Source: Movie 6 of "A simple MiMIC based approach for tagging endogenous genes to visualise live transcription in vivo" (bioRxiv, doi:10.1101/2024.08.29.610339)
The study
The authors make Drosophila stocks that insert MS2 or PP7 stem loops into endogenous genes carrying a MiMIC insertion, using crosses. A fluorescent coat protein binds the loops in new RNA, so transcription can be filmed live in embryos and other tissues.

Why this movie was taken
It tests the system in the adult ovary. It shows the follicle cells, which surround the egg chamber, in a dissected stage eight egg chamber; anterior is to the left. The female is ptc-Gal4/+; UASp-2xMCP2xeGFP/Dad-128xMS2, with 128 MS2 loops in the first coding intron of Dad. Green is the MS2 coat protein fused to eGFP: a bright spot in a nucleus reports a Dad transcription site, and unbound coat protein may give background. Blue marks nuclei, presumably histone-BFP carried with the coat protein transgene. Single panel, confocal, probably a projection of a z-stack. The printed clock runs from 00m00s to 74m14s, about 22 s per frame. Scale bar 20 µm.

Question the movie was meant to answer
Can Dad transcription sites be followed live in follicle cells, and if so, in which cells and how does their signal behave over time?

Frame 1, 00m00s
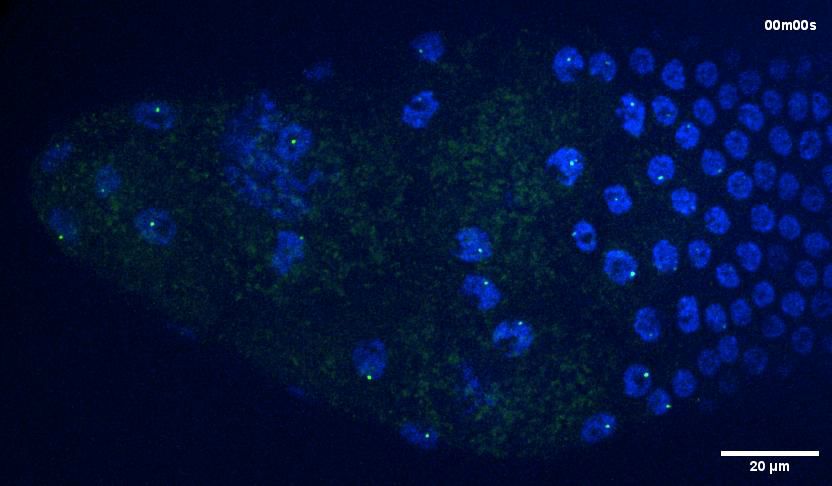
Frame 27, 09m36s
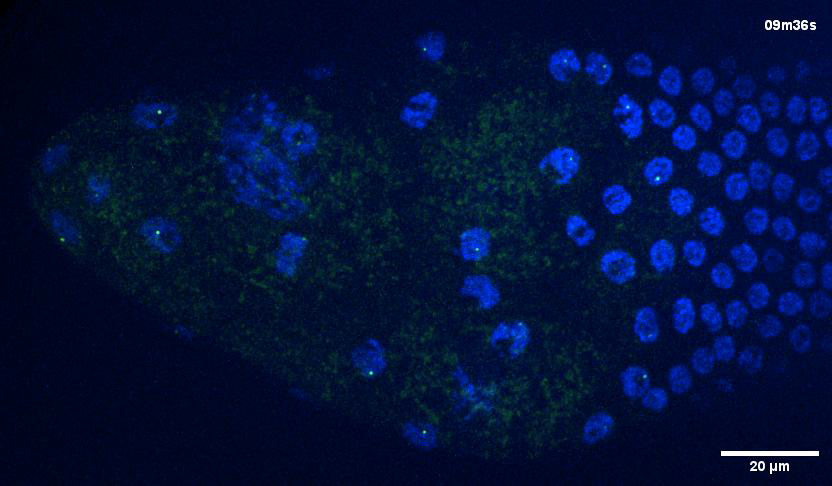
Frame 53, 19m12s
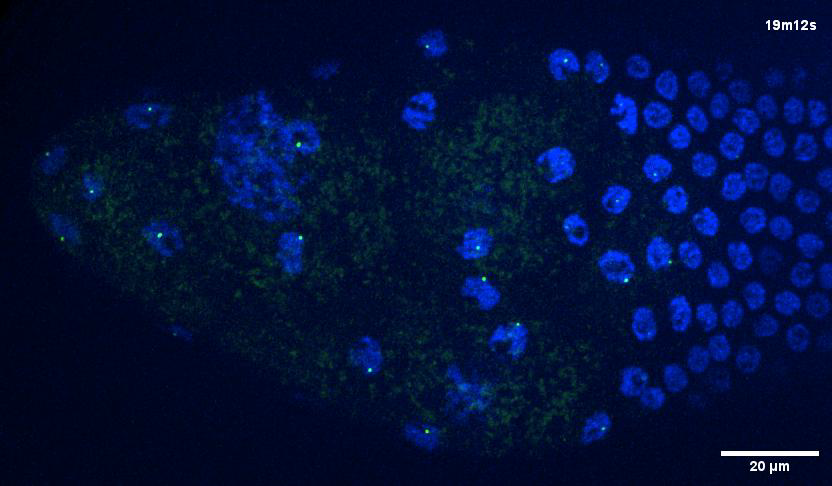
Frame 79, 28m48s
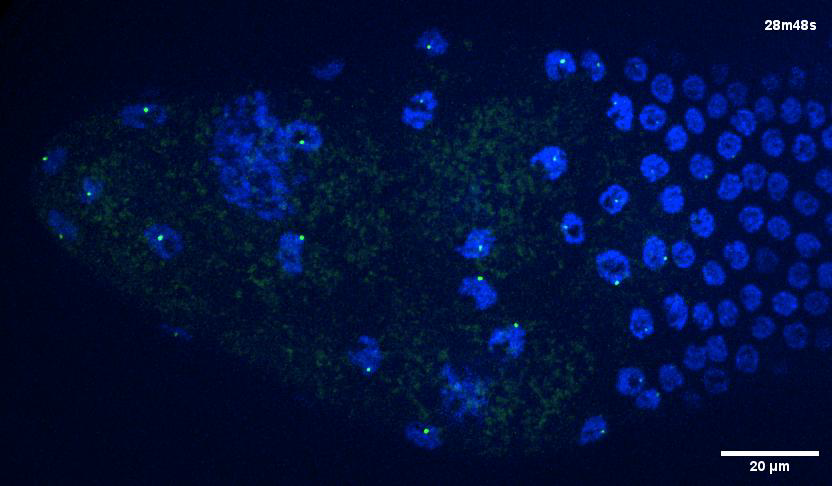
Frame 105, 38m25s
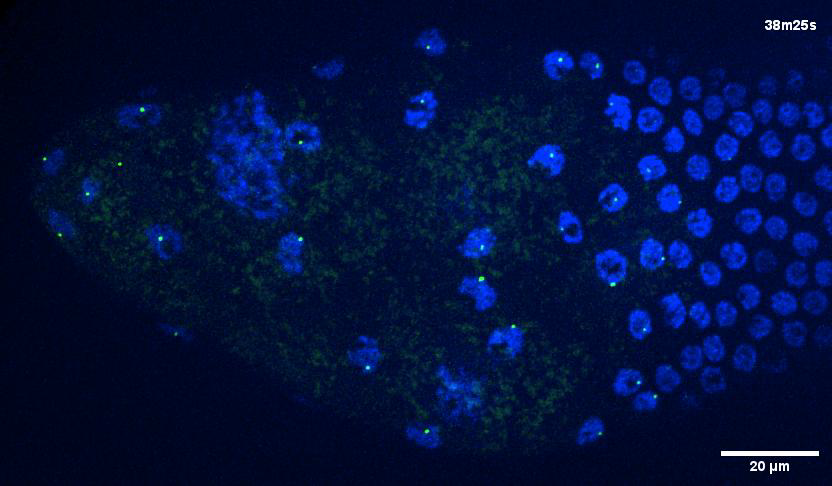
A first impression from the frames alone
A shared dip and rebound of Dad output, with the packed front recovering about 10 min after the stretched cells. Seen, with values from the notes: summed MS2 signal falls across the domain by about 10 min. Stretched loci mostly recover by 17-19 min, and front-row loci follow roughly 10 min later. Background and histone signal stay steady during the first fall. Established: Dad is an inhibitory Smad that restrains the BMP signal that induces it. Inference: a shared undershoot and recovery could be delayed negative feedback, a transient response to dissection, or a brief change in BMP input. The delay between regions could reflect weaker input at the edge or a signal spreading posteriorly. The background does not predict a domain-wide pulse.

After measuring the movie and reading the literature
Dad transcription dips and rebounds across the follicle
In one dissected fly egg chamber, 24 of 30 follicle cells transcribing the BMP-feedback gene Dad turned it down and then up again within the first part of the hour, mostly together, with six of nine measurable front-row cells recovering about ten minutes late; the cause is untested.

What cannot be tested comes first. This is one egg chamber, with no BMP-independent gene, no pMad reporter, no second chamber movie and no known time since dissection. The cause of what follows is open.

Dad encodes an inhibitory Smad induced by BMP signalling. The first reader saw its output dip and rebound across the domain, with the packed front recovering later. I followed nuclei and not spots, so silent periods were measured, with posterior nuclei as noise floor.

The dip is real in 24 of 30 active cells: 15 of 18 stretched and 9 of 12 packed. Six do not dip. Time-shifted controls give about 13-16 dips by chance, so the count alone is modest evidence; shared timing is stronger, with 20 of 30 troughs at 7-20 min against 6 expected and pairwise correlation 0.54 against at most about 0.15. Synchrony is strong among stretched cells and weak among packed ones (0.69 and 0.26). Histone and free coat protein in the same nuclei do not dip, and the rebound excludes bleaching. Background outside the tissue steps down at frame 29, near the trough, but the fall precedes it and spots do not jump.

The delay belongs to a subset. Six of nine measurable packed cells recover at 27-33 min; three recover with the stretched cells. The difference survives the choice of boundary (p 0.004), yet its interval is wide (0.2-14.0 min), it includes zero on group means, and neither group alone shows a significant gradient. The fall has no anterior-posterior order, which argues against a travelling wave.

After 40 min the domain fades, until 11 of 30 sites remain clear. A tissue that starts in decline, rebounds and fades does not look like a steady state. I favour a cue from explanting or imaging onset, about 60%. The paper's wing-disc traces give some support: 3 of 3 plotted Dad cells start high, switch off within about 11 min and return (Fig S4C), though these were chosen cells. Two things speak against it: brain loci in Movie 7 show no shared dip, and two cells of another chamber have different timing (Fig S3C). Dad feedback may shape the rebound but would not alone align cells.

The paper plots two of these cells and reads them as heterogeneous (Fig 5D). The published version says transcription was maintained in the tissue throughout. Population synchrony is not reported. The practical point is that two traces hide a strong common mode here. The decisive test is a second colour on a BMP-independent gene, in several chambers started at known times after dissection.

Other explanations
1. Shared change in BMP input, or delayed Dad feedback (about 20%). For: Dad is a BMP-induced inhibitory Smad; output overshoots in 18/18 stretched and 8/12 packed cells, then falls. Against: feedback inside each cell does not by itself align cells; no pMad readout. It could shape the rebound after a global cue.

2. Signal spreading posteriorly (under 10% for the whole pattern). For: recovery time follows AP position, also after partialling out dip depth (0.66) or nuclear blue (0.58). Against: fall and final fade are unordered, 3 of 9 packed cells recover early, neighbours are no more alike than distant cells, no significant trend within either group. Weaker input at the domain edge fits equally.

3. Focus or z-clipping (about 5%). For: the sample moves in z (nuclear blue rises, nurse nuclei appear), and recovery time has a borderline link to nuclear blue (rho 0.40, p 0.06). Against: that drift is monotonic and nuclei do not dip. A projection cannot wholly exclude it.

4. Acquisition change at frame 29 (about 5%). For: the mean trough lies within a few frames of it. Against: the fall precedes it, spots do not step, 9 of 30 minima fall before frame 26 and 17 after frame 31.

5. Independent bursts coinciding (<1% for stretched cells): rejected by shift nulls. For packed cells alone synchrony is weak.

6. Bleaching: excluded for the dip by the rebound; may add to the final fade.

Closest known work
Nearest: PMC11701513 (published version, opened at passages): same movie, one of the dips plotted and read as single-cell heterogeneity. New here: the count (24 of 30), the shared timing, the late subset of front cells and the shared fade.
PMC7703951 (opened at passages): graded pMad in anterior follicle cells and AP-progressive stretched-cell flattening over stages; no minute-scale transcription.
PMC6341649 (opened at passages): Dpp induces Dad in a cell line with feedback on pathway genes; no live single-cell dynamics.
PMC7941016 (opened at passages): the ovary mounting protocol; warns of mechanical stress, drift and bleaching, not transcription transients.
PMC4105941 (search opening only): self-limiting TGFbeta/Smad dynamics in HaCaT cells.
PMC6706658 (search opening only): synchronised MS2 profiles under Notch in embryos.
PMC7527239 (search opening only): BMP level sets burst frequency in embryos.
Searches found no report of a shared Dad transcription transient in follicle cells; the search covers only open titles and abstracts.

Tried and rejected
Spot-only linking gave many noise tracks; replaced by nucleus-based measurement. Rejected: bleaching as cause of the dip, duplicate frames, saturation, a detection-threshold effect, chance coincidence of independent bursts, the frame-29 step as an instant artefact in spot values. Not supported: local spread between neighbours, AP order of the fall or fade. Re-tested on request: dip count against two shift nulls and delay over seven boundaries. A mean drop at about 55-57 min comes mainly from s20, s6 and a1. Movie 7 decline is mostly selection plus mild loss. My first wording, "almost all cells ... together", was too strong and is narrowed to 24 of 30.

